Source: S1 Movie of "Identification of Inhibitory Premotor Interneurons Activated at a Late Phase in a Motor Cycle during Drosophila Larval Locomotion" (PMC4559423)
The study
The authors look for interneurons of the ventral nerve cord that take part in larval crawling. They study a class called GVLIs, one pair in each abdominal neuromere A1-A7, labelled by the driver R26F05-Gal4, which also labels a few cells in the brain and subesophageal ganglion.

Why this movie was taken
To test the effect of switching these neurons on in intact, freely behaving third-instar wandering larvae. CsChrimson is a red-shifted channelrhodopsin that depolarises neurons under red light. Larvae are either control (CsChrimson/+) or R26F05>CsChrimson, raised on food with all-trans retinal. Each larva is filmed on an agar plate under dim white light with a CCD camera on a microscope, at 15-30 frames per second. Red light (660 nm, about 30-40 µW/mm2) is applied for several seconds during a peristaltic wave; the label ON or OFF shows whether it is applied. There is no fluorescent readout. The clips appear to be shown one after another, probably control first, but this order is not confirmed. No clock or scale bar is visible in the frames seen.

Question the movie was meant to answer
Does red light change the larva's movement, and does this differ between genotypes?

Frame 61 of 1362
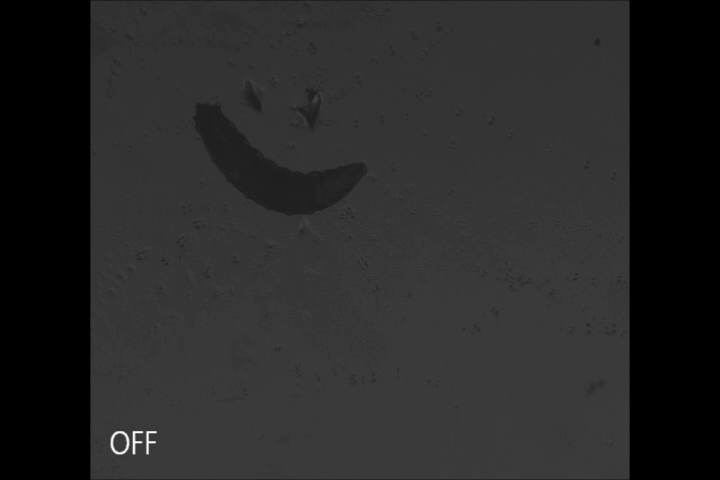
A third-instar larva crawls using a segmented body wall: each abdominal segment has its own muscles, driven by motor neurons in the matching neuromere of the ventral nerve cord. In forward crawling, contraction is known to start at the tail and pass segment by segment to the head, shortening and lifting each segment before it re-extends ahead. Interneurons set the order and timing of this wave, and bending comes from unequal contraction of the left and right sides. The GVLIs, one pair per neuromere from A1 to A7, are candidates for shaping it. In R26F05>CsChrimson larvae, red light should depolarise them, along with a few labelled brain and subesophageal cells. A control larva carries CsChrimson without the driver, so any response there would reflect light itself; in another study red light did not change the turning of control larvae (PMC4466337).

The opening title card names this animal as the control, CsChrimson/+, and the light is OFF, so the larva is under its own neural control. Its body is curved into a smooth C, so the muscles on the concave side are probably shorter, as in a turn or head sweep. The tapered end is probably the head, and the blunt end with small projections the tail. Scalloped folds along the flank mark the segments, but one frame cannot show whether a wave is travelling.

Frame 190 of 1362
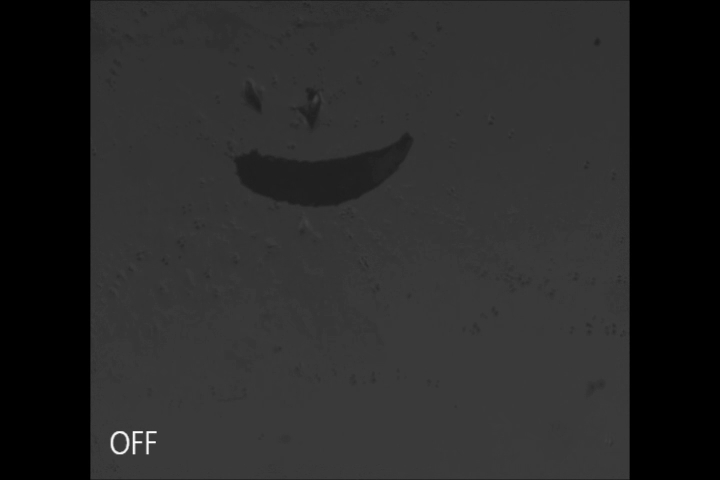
The control larva crawls forward in a steady rhythm, so its central circuits are producing regular waves that drive the body wall. The light stays OFF, making this the baseline for later stimulation. The tapered end leads and the blunt end follows, which supports the earlier head and tail assignment. The tail steps forward three times, about 52 frames apart (roughly 1.7-3.5 s at the recording rate). Each of the first two steps is followed some 30-40 frames later by a head reach, in which the short, blunt front segments lengthen again. This tail-then-head order is what a contraction wave running from posterior to anterior would give, although the silhouette hides the segments in between. The third tail step comes just before the interval ends, so its wave is probably still in the abdomen.

The C shape opens because the bend stays near the same place on the agar while the body travels through it, so the curve shifts toward the tail. It therefore looks more like the trace of an earlier turn than a held contraction. Late on, the head curves again toward the same side, probably through stronger contraction of the anterior muscles on that side, steering the path.

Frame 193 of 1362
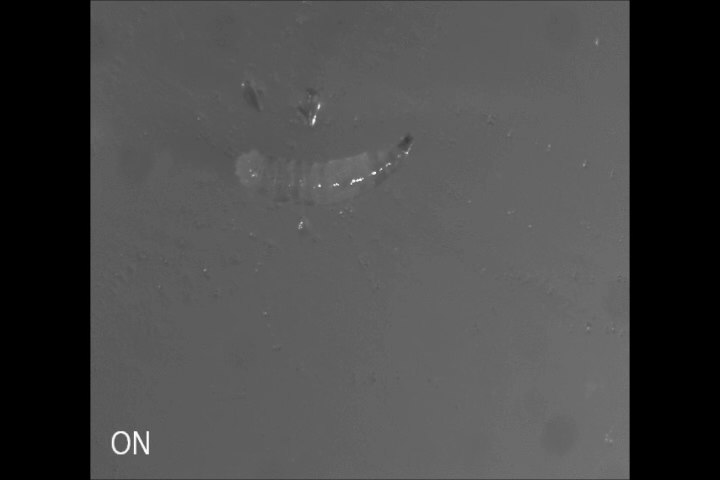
The control larva has just entered the stimulation period and has not visibly responded: with the light ON, its head, tail and bend hold almost the same positions as three frames earlier. If playback keeps the recording rate, that is only about 0.1-0.2 s. Without the driver its GVLIs should carry no CsChrimson, so the light should not depolarise them. Any change in crawling would have to come from the light itself, and would need time to pass through sensory neurons, motor neurons and muscle.

The larva looks brighter because its cuticle reflects the added light, not because neurons are active. That light exposes closely spaced folds in the posterior to middle abdomen, while more anterior segments look longer and smoother. The folded segments are probably contracted, placing a forward wave partway along the body, as expected so soon after the last tail step. The dark tapered tip, probably the mouth hooks and head skeleton, strengthens the head assignment.

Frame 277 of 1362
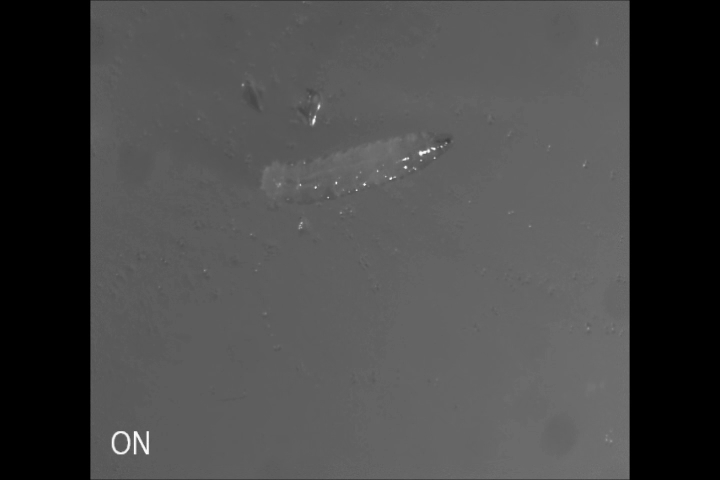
The control larva keeps crawling forward under red light, so its wave-generating circuit is neither stopped nor reversed. The contraction suspected when the light came on proves to be a real forward wave: its folds pass into the anterior segments within about 20 frames, the front re-elongates and the head pushes ahead while the tail stays planted. A new wave is then launched during stimulation. About 50 frames after light-on the tail is drawn forward by roughly 8% of body length, folds appear in the posterior segments, and the folded zone runs forward to the head in about 30 frames (roughly 1-2 s at the recording rate). Motor neurons are therefore still being recruited from tail to head. The head's bend also relaxes, straightening the body, probably as left and right muscle activity becomes more even.

This is expected of a larva that lacks the driver for CsChrimson. The tail step comes about 61 frames after the previous one, against about 52 between earlier steps in the dark. That is a small delay in a single stride, too little to show that light alone slows crawling.

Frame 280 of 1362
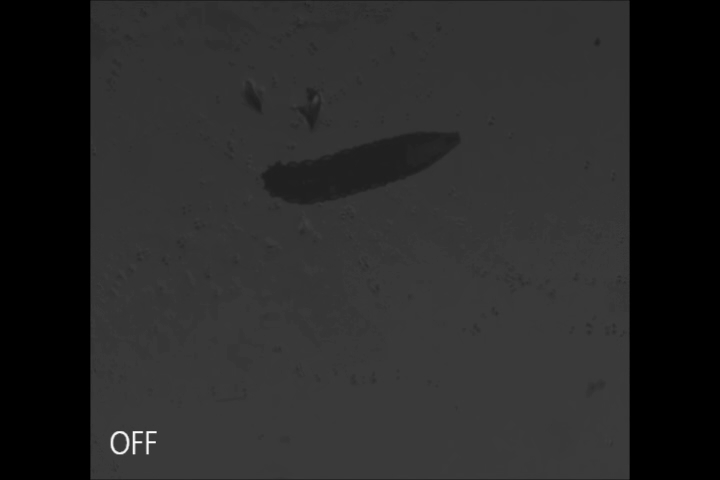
The control larva carries its forward stride straight through the end of stimulation. With the light now OFF, the tail stays planted while the head tip reaches slightly further ahead, by roughly a twentieth of body length, though the change in lighting may alter how much of the pale tip is visible. The anterior segments are probably finishing their re-elongation at the end of the wave that had just reached the front, as their muscles relax and body fluid pressure pushes the head out.

Only about 0.1-0.2 s has passed at the recording rate, too little to reveal a change in rhythm. With no CsChrimson expected in its GVLIs, this larva should show no rebound from them, so anything that follows light-off here can only reflect dimming or its own exploration. The scalloped posterior edge stands out because the body is now a silhouette, so it is not evidence of a new contraction.

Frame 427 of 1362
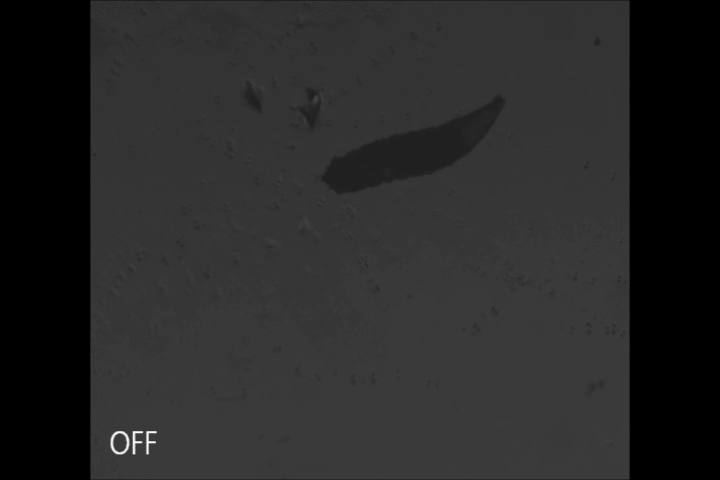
With the light off, the control larva shifts from straight crawling to slow progress broken up by head sweeps. The tail steps twice in short moves, then, about 40-50 frames after light-off (roughly 1.3-3.3 s at the recording rate), the front segments bend to one side while the abdomen stays nearly straight. The head straightens and the tail steps again by about 7% of body length. The front then shortens into a blunt end and swings to the opposite side. Muscles on the left and right of the anterior segments are probably being recruited in alternation, with little bending drive further back.

The tail barely moves for about 50 frames spanning the second sweep, then is drawn forward by about a tenth of body length while the head stays turned. Crawling has therefore resumed toward the new heading, as in the sample-then-turn behaviour known from larval navigation. Overall the tail advances a little under a third of a body length.

The sweeps cannot come from light-driven GVLIs, since the driver is absent. Spontaneous exploration or a sensory response to dimming could explain them, and they show how much an unstimulated larva varies its stride.

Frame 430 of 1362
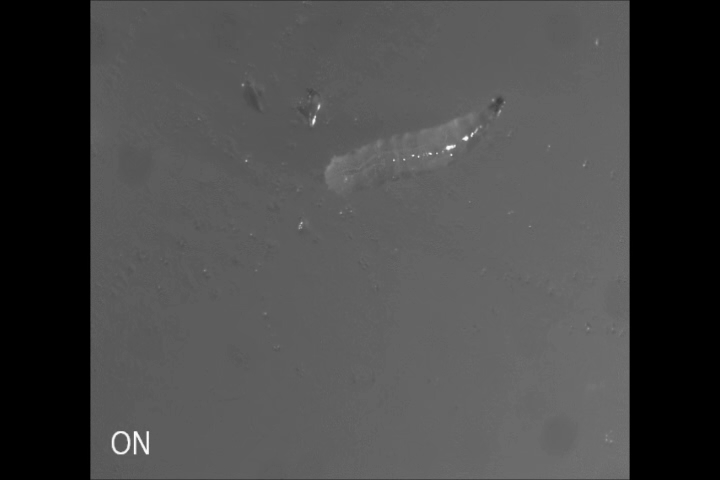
The control larva enters a second stimulation period without a visible response. With the light ON again, its head holds the same position and sideways bend, and the tail has moved forward by no more than the change in lighting could explain. Three frames last only about 0.1-0.2 s at the recording rate, too short for a sensory response to the light to reach the muscles and change a stride.

The posture matters as a starting point. The tail was drawn forward just before this, and transverse folds now show in the posterior to middle abdomen while the head end stays slender and extended. A forward wave has therefore probably left the tail without reaching the anterior segments, so the light arrives mid-stride, as it did the first time. The paired lengthwise lines near the tail are probably the dorsal tracheal trunks. If this wave again runs through to the head, red light alone would twice have failed to interrupt a wave in flight.

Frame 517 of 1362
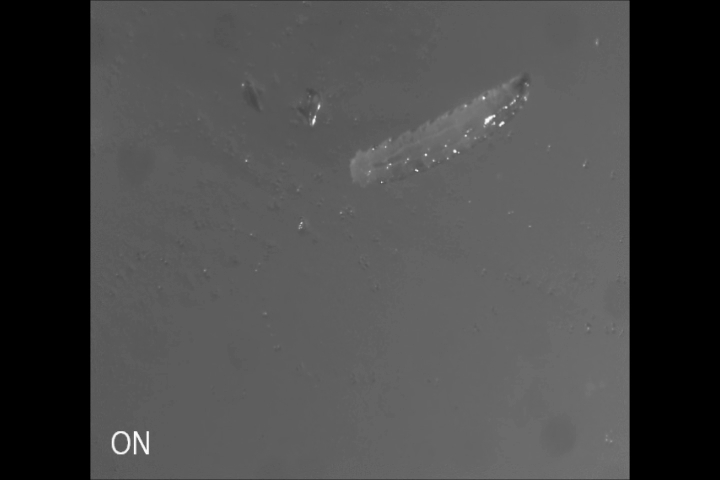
The control larva again keeps crawling forward in red light: the wave that had reached mid-abdomen when the light came on runs through to the head. Its abdominal folds smooth out from back to front while the tail stays planted, and the head then pushes forward by roughly a tenth of body length as the anterior segments re-elongate. The tail is next drawn forward, folds reappear in the posterior abdomen, and they travel to the front in about 30 frames before the head extends again. The curved body also straightens as it moves along its new heading.

Motor neurons are therefore still being recruited from tail to head, and the cord can launch a new wave during stimulation. This tail step follows the last one before light-on by about 53 frames, roughly 2-4 s at the recording rate. That matches the 52-frame stride of the first light-off period, so red light has not measurably slowed this larva.

Two uninterrupted responses in an animal without the driver show that the light alone does not stop a forward wave.

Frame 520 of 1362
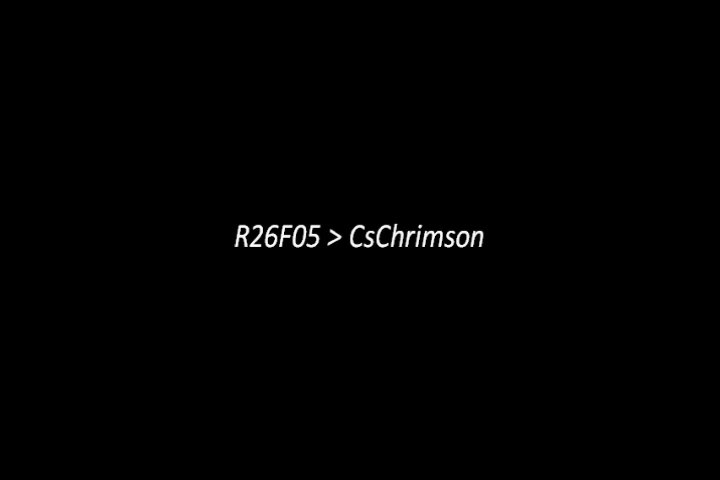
The movie now moves to larvae that should carry CsChrimson in the GVLIs: a title card reads R26F05 > CsChrimson, and no animal is in view. The previous larva was the CsChrimson/+ control, so red light, and any sensing of it by the larva, is not enough to stop forward waves at this intensity. That clip ends with the light still ON, so its second light-off response is unknown.

In the next larva, light should depolarise the GVLIs of A1-A7 almost together, overriding any segment-by-segment timing they normally have. If they mainly suppress motor output, a travelling wave should slow or stall with segments relaxed; if they mainly excite it, many segments should shorten together. Labelled brain and subesophageal cells could also contribute, so a difference between genotypes would not by itself single out the GVLIs.

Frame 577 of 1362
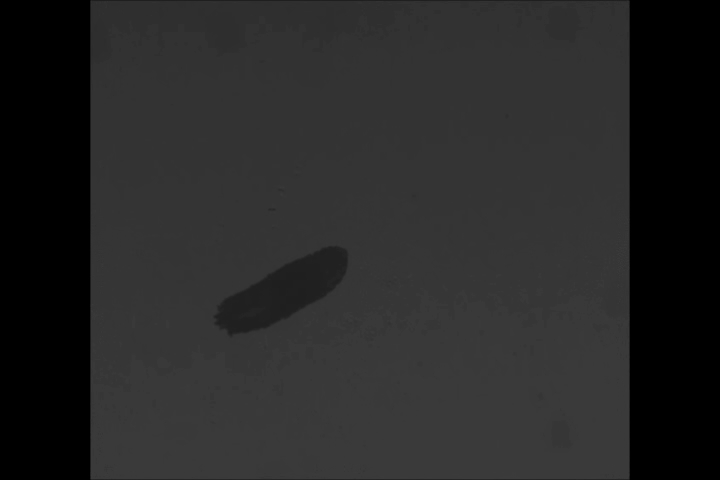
The R26F05>CsChrimson larva appears before any obvious stimulation: no ON or OFF label is visible, but the dim silhouette matches the earlier light-off periods. Its GVLIs should therefore be driven only by their normal inputs, and whatever its muscles are doing now serves as its own baseline.

The body is straight, so left and right muscles are probably about equally active. The end with small projections, likely the spiracles and sensory cones, is probably the tail, with a pale streak beside it that may be a tracheal trunk. The opposite end, probably the head, is blunt and broad instead of tapered, and the whole animal is short and stout. Its anterior segments are probably contracted with the head drawn in, as when the earlier larva's wave reached the front. A pause with the head withdrawn could look the same, and one posture cannot separate them. Re-elongation of the head followed by the tail being drawn forward would show that this genotype crawls normally without red light.

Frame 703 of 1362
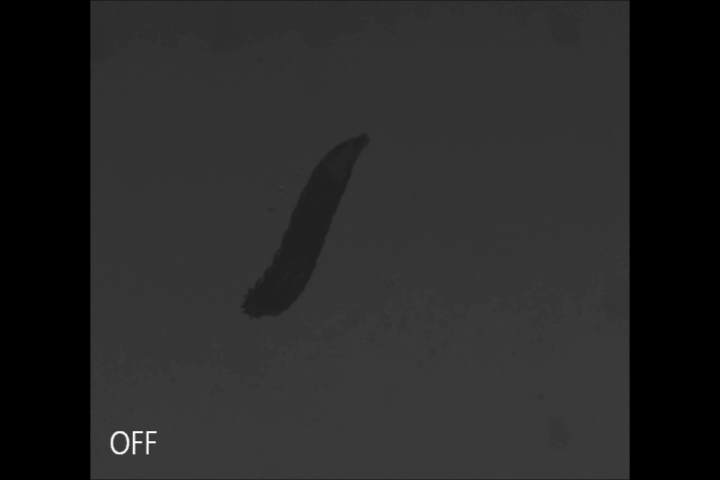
With the light OFF, the R26F05>CsChrimson larva turns and then resumes forward crawling, so it can bend, extend and draw its tail forward without red light. The front segments first bend sharply to one side while the tail stays planted, probably because anterior muscles on that side contract more strongly. The short body then lengthens by roughly 40% as the head reaches along the new heading, which supports the earlier reading that the anterior segments were contracted. Muscle relaxation and body-fluid pressure probably drive this extension.

The head briefly blunts and then extends again. Meanwhile the tail is drawn forward by about an eighth of body length and the bend opens, with closer scalloping along the posterior flank. A new forward wave has probably started at the tail, although the views are too sparse to follow it between segments. At the end the head curves to the opposite side, so this is a steering animal, not a steady straight-line baseline for judging the effect of light.

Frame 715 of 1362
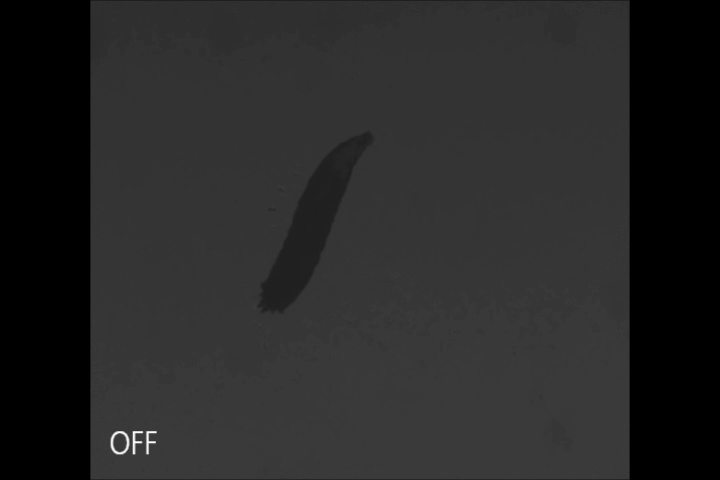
The R26F05>CsChrimson larva carries its forward stride onward with the light still OFF, confirming that the new wave suspected earlier really started at the tail. Over 12 frames (roughly 0.4-0.8 s at the recording rate), the tail is drawn forward by nearly a tenth of body length, while the head keeps its bend and creeps ahead only slightly. The tail moves steadily at first, then nearly stops in the last few frames, as if the posterior segments have completed their step.

The scalloped folds along the posterior flank smooth out over the same period and the posterior bend straightens. The posterior muscles are therefore probably relaxing as contraction passes forward, and the more even left and right outline brings the tail into line with the body. The wave front is probably in the middle abdomen, though the silhouette hides it. The head has not yet made its large forward reach, so the larva is mid-stride, a useful starting point for testing whether GVLI activation interrupts a wave.

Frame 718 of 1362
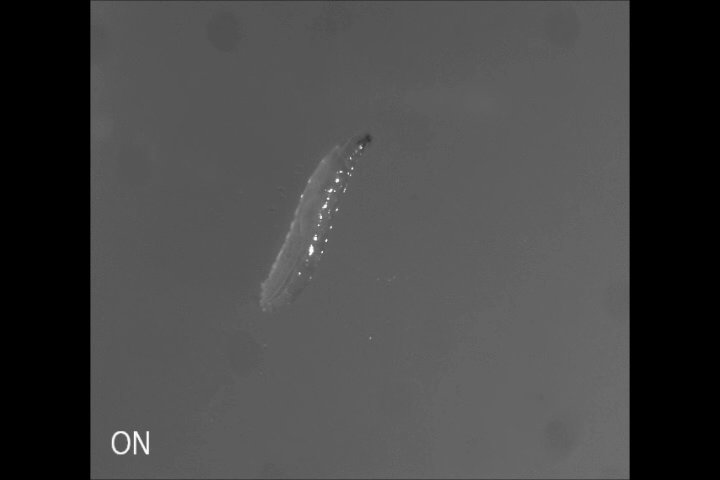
The R26F05>CsChrimson larva has just entered its first stimulation period and has not visibly responded. With the light ON, its head, tail and gentle anterior bend keep their positions from three frames earlier, about 0.1-0.2 s at the recording rate. The GVLIs are probably already depolarised, but any effect still has to pass through motor neurons and muscle before it shows.

The added light reveals the dark mouthparts at the leading tip and, near the tail, paired lengthwise lines that are probably the dorsal tracheal trunks, confirming the body axis. The bright spots are reflections from the wet cuticle, not neural activity. No tightly folded block of segments stands out, so the wave front still cannot be placed. The tail had just finished its step and the head has not yet reached forward, so the stimulus probably arrives mid-stride, as in the control. There the wave ran on to the head; a stalled head here would suggest that activating the labelled neurons interrupts it.

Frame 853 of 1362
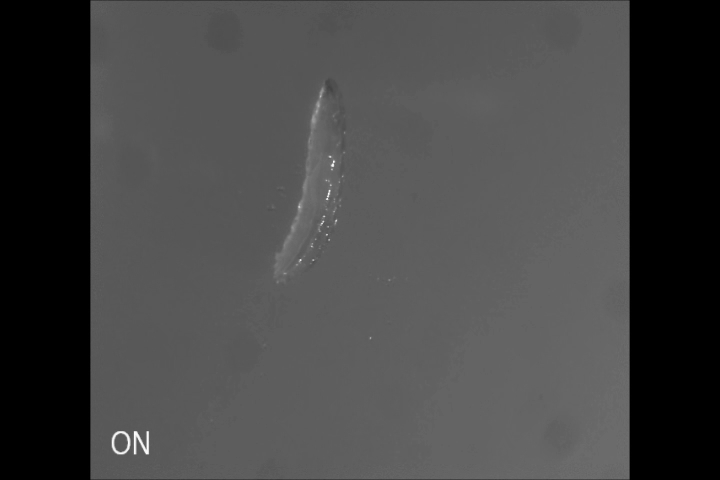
Under red light, the R26F05>CsChrimson larva stalls mid-stride, then resumes crawling while the light is still ON. The wave that was under way dies out: segments in the front half creep forward for about 15 frames and stop. The abdomen then lies still for about 80 frames (roughly 2.7-5.4 s at the recording rate), and the tail stays planted for nearly 100. The expected forward reach is missing, unlike in the control, which completed a wave and began another in fewer frames. Depolarised GVLIs may therefore be suppressing motor output or blocking its spread between neuromeres. The abdomen does not shorten as a whole, which argues against broad muscle excitation.

The block is partial or temporary. During it the head bends further, draws in bluntly, swings to the opposite side and extends, so anterior motor circuits stay active. The tail then advances by about an eighth of body length, and this new wave reaches the front in about 25 frames, as fast as the control's. Once launched it is not slowed, so posterior drive has recovered, perhaps as channel current or neuronal firing declines. Because the control also paused during head sweeps with the light OFF, a repeat is needed to rule out spontaneous exploration.

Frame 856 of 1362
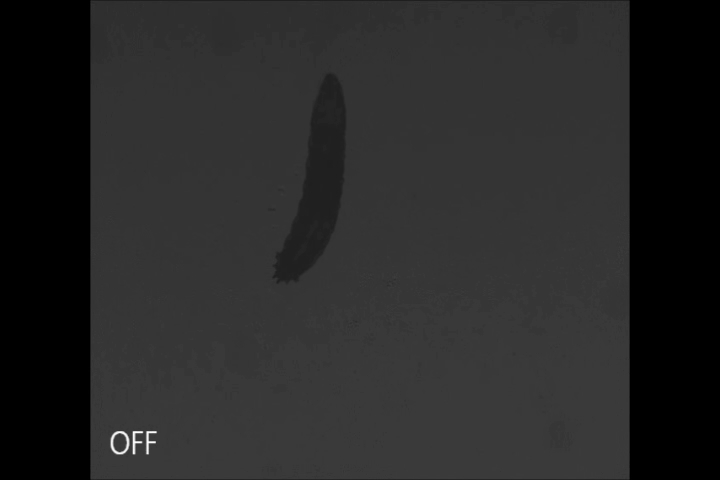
The R26F05>CsChrimson larva shows no distinct reaction to the end of stimulation. With the light now OFF, its tail stays planted and its posterior bend is unchanged. The head tip lies only about 2-3% of body length further forward, which could be slow extension or simply the pale tip showing better in silhouette. About 0.1-0.2 s has passed at the recording rate. CsChrimson should mostly have closed, but GVLI firing and its downstream effects may take longer to fade, so neither rebound nor release can be judged yet.

The tail step came before light-off, so losing the light cannot have restarted crawling. The motor circuit escaped the stall while the labelled neurons were still being driven, as expected if their suppression is incomplete or fades. The tail has recently stepped, so a forward reach by the head would now complete the stride. Faster, regular waves in the dark would support a light-dependent slowing.

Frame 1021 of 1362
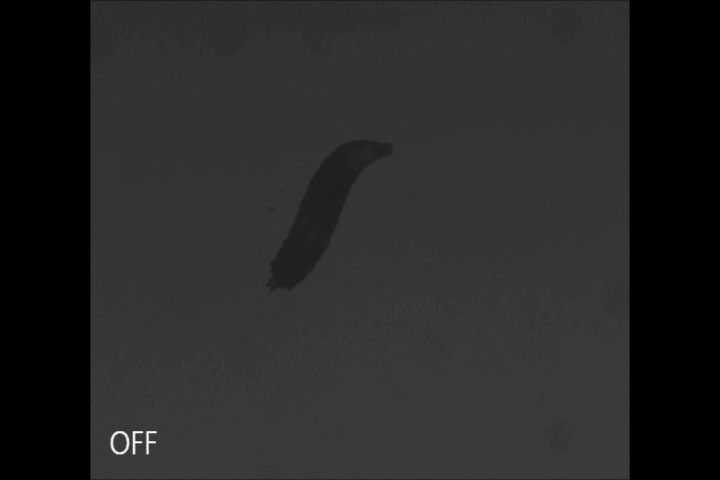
The R26F05>CsChrimson larva first finishes its stride after light-off, then turns instead of starting another. For about 20 frames (roughly 0.7-1.4 s at the recording rate) its front re-elongates into a narrow tip and the body lengthens by about a tenth, as the wave that escaped the stall ends at the head. The anterior segments then bend to one side and draw in sharply, shortening the body by about 30% over the next 35 frames, before extending along the new heading. Stronger contraction of anterior muscles on one side, then relaxation, probably drives this. The tail stays planted for most of the 165 frames (about 5.5-11 s).

No new forward wave follows: the head bends further and pulls back, and some 20 frames later the tail begins to slip backward, by about 5% of body length. This head-then-tail order fits the start of a backward wave, but no travelling contraction is resolved.

Turning can thus hold the tail still without red light, which weakens the earlier case that GVLI activation caused the stall. A lingering after-effect or spontaneous exploration could explain this pause; the control also swept its head after light-off, but still moved forward.

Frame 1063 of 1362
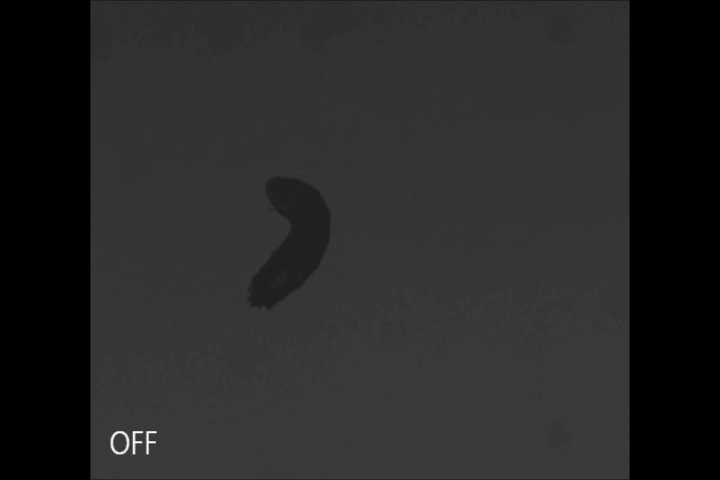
The R26F05>CsChrimson larva takes a backward step, then swings its head to the opposite side, all with the light OFF. During the first 14 frames (about 0.5-0.9 s at the recording rate), the head draws in bluntly while the tail slides backward by roughly a tenth of body length. This continues the earlier slip and strengthens the suggestion of a backward wave. Such waves are known to run from head to tail, but the silhouette does not resolve their order here.

The tail then stays planted while the anterior half bends steadily into a hook over about 21 frames, probably through stronger contraction on the new concave side. The pointed head tip briefly reaches out, then blunts, as if the larva were probing a new heading.

Reversal and turning therefore occur without light-driven GVLI activity, about 7-14 s after light-off. Spontaneous exploration seems more likely than a lingering CsChrimson effect, and this restless baseline makes one stall under light harder to interpret.

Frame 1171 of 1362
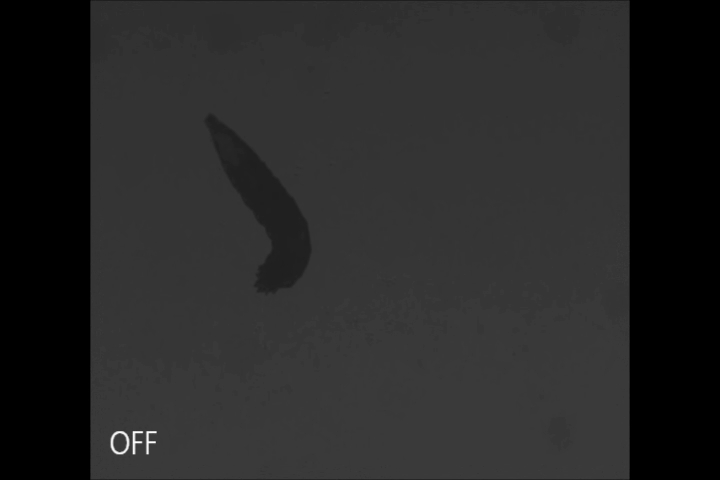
The R26F05>CsChrimson larva completes its turn and returns to forward movement with the light still OFF. Its head first hooks further round, then reaches out as a narrow tip and swings part of the way back, settling on a new heading. The anterior and middle segments lengthen, and the bend retreats into the posterior abdomen. Muscles on the concave side are probably relaxing from the front backward while body-fluid pressure extends the head.

The tail stays nearly planted for about 95 frames (roughly 3-6 s at the recording rate). In the last 10 it is drawn forward by about 4% of body length while the head reaches ahead by about 13%. Head and tail are known to move together at the start of a forward stride, before the wave itself (PMC9199175), so a new forward wave has probably just begun at the tail.

The earlier reversal was therefore brief, and forward drive remains available. Yet this unstimulated reach alone outlasts the control's whole stride of about 52 frames, if playback is equal. A long planted tail under red light would thus not by itself show GVLI-driven suppression; interruption of the new wave would be more telling.

